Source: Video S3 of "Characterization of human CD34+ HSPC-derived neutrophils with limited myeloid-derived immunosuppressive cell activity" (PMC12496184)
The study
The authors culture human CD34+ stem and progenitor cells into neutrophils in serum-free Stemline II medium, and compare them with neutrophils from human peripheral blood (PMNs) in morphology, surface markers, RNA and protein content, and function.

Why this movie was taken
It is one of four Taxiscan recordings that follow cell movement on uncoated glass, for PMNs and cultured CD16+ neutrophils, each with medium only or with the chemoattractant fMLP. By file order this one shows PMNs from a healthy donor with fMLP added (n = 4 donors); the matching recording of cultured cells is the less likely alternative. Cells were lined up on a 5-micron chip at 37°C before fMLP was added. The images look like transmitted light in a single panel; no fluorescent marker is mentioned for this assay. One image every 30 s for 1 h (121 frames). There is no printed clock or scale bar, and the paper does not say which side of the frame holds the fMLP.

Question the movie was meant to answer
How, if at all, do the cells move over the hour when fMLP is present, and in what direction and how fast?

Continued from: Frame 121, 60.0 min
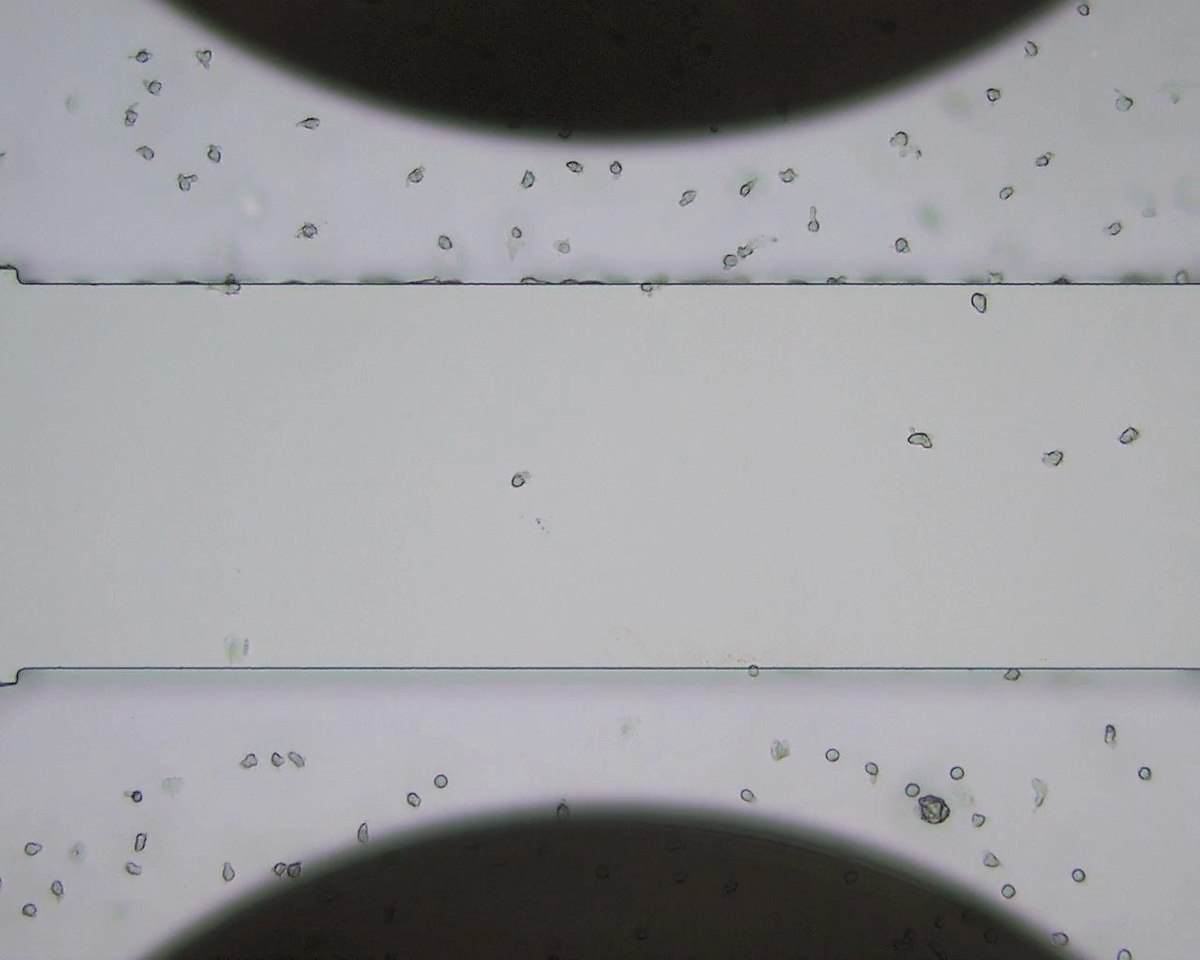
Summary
Human neutrophils, most likely PMNs by file order, are set crawling across a shallow terrace, probably by fMLP acting through FPR1; actin fronts and myosin-driven rear release are inferred from shape, not seen. At 0 min the cells line one edge. They flatten inside by 1 min and advance as a band, about a third across at 5 min and two-thirds at 10. The leader exits at about 11 min, many cells are at or beyond the far edge by 13.5, and the band has nearly cleared by 17.5. Past that edge they round up, spread on the step and disperse without a shared direction.

Recruitment continues as a trickle and rises around 26-39 min, with new cells still climbing straight and fast. The first return appears at 18.5 min, and deep returns follow from about 40 min. One slow climber nearly reaches the exit at 43 min, then turns back without leaving. By 60 min forward traffic has nearly stopped: only two stragglers inch forward, while returners and the reversed climber occupy the rest of the terrace. Unlabelled images cannot separate gradient decay, desensitisation and secreted signals.

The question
The movie answers this largely. Direction during the first 17.5 min is clear: the population crosses from the starting edge to the opposite one (0, 5 and 13.5 min). Motionless round neighbours argue against flow. Free cells move at about 15-27 µm/min, late recruits at up to 37, and stragglers at 2-13, all assuming a terrace of about 260 µm, since there is no scale bar. Later, direction weakens: cells run sideways by 22 min and crawl back by 44.5-60 min.

In the recording that by file order shows PMNs in medium only, scattered cells also climb, the fastest nearly across by 10 min, but no band forms and about half the cell-covered area near the starting edge remains at 60 min; here that strip is almost clear by 10 min. So fMLP probably adds mass recruitment and a shared direction rather than motility itself. Chemotaxis is the best reading, but the fMLP side is unstated, each condition is one recording here, and cell identity rests on file order.

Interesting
1. Some cells return from the far compartment, two reaching about 105 and 150 µm inside, and one climber reverses just short of the exit. This could mean gradient decay, FPR1 desensitisation or reverse migration; the reversed climber shows that crossing is not required. The movement is certain, the cause is not. Image a fluorescent tracer for the gradient, refresh fMLP late, and block LTB4 or CXCL8 receptors.

2. Pale, spread or tailed cells slow, and often speed up after narrowing or retracting the tail. Unstable fronts or slow rear release may limit speed. I am moderately sure of the link, though some pale cells stayed fast and one compacted without gaining speed. Track shape against speed with F-actin and myosin reporters, and inhibit ROCK or block β2 integrins.

3. Responsiveness differs: late recruits include the fastest climbers, while the spread cell and the round edge cell never cross. Priming, receptor level or viability could explain this, as could loss of the cue reaching particular cells. I am sure of the difference, not its cause. Combine tracking with FPR1 and viability staining, and sort FPR1-high and FPR1-low cells.

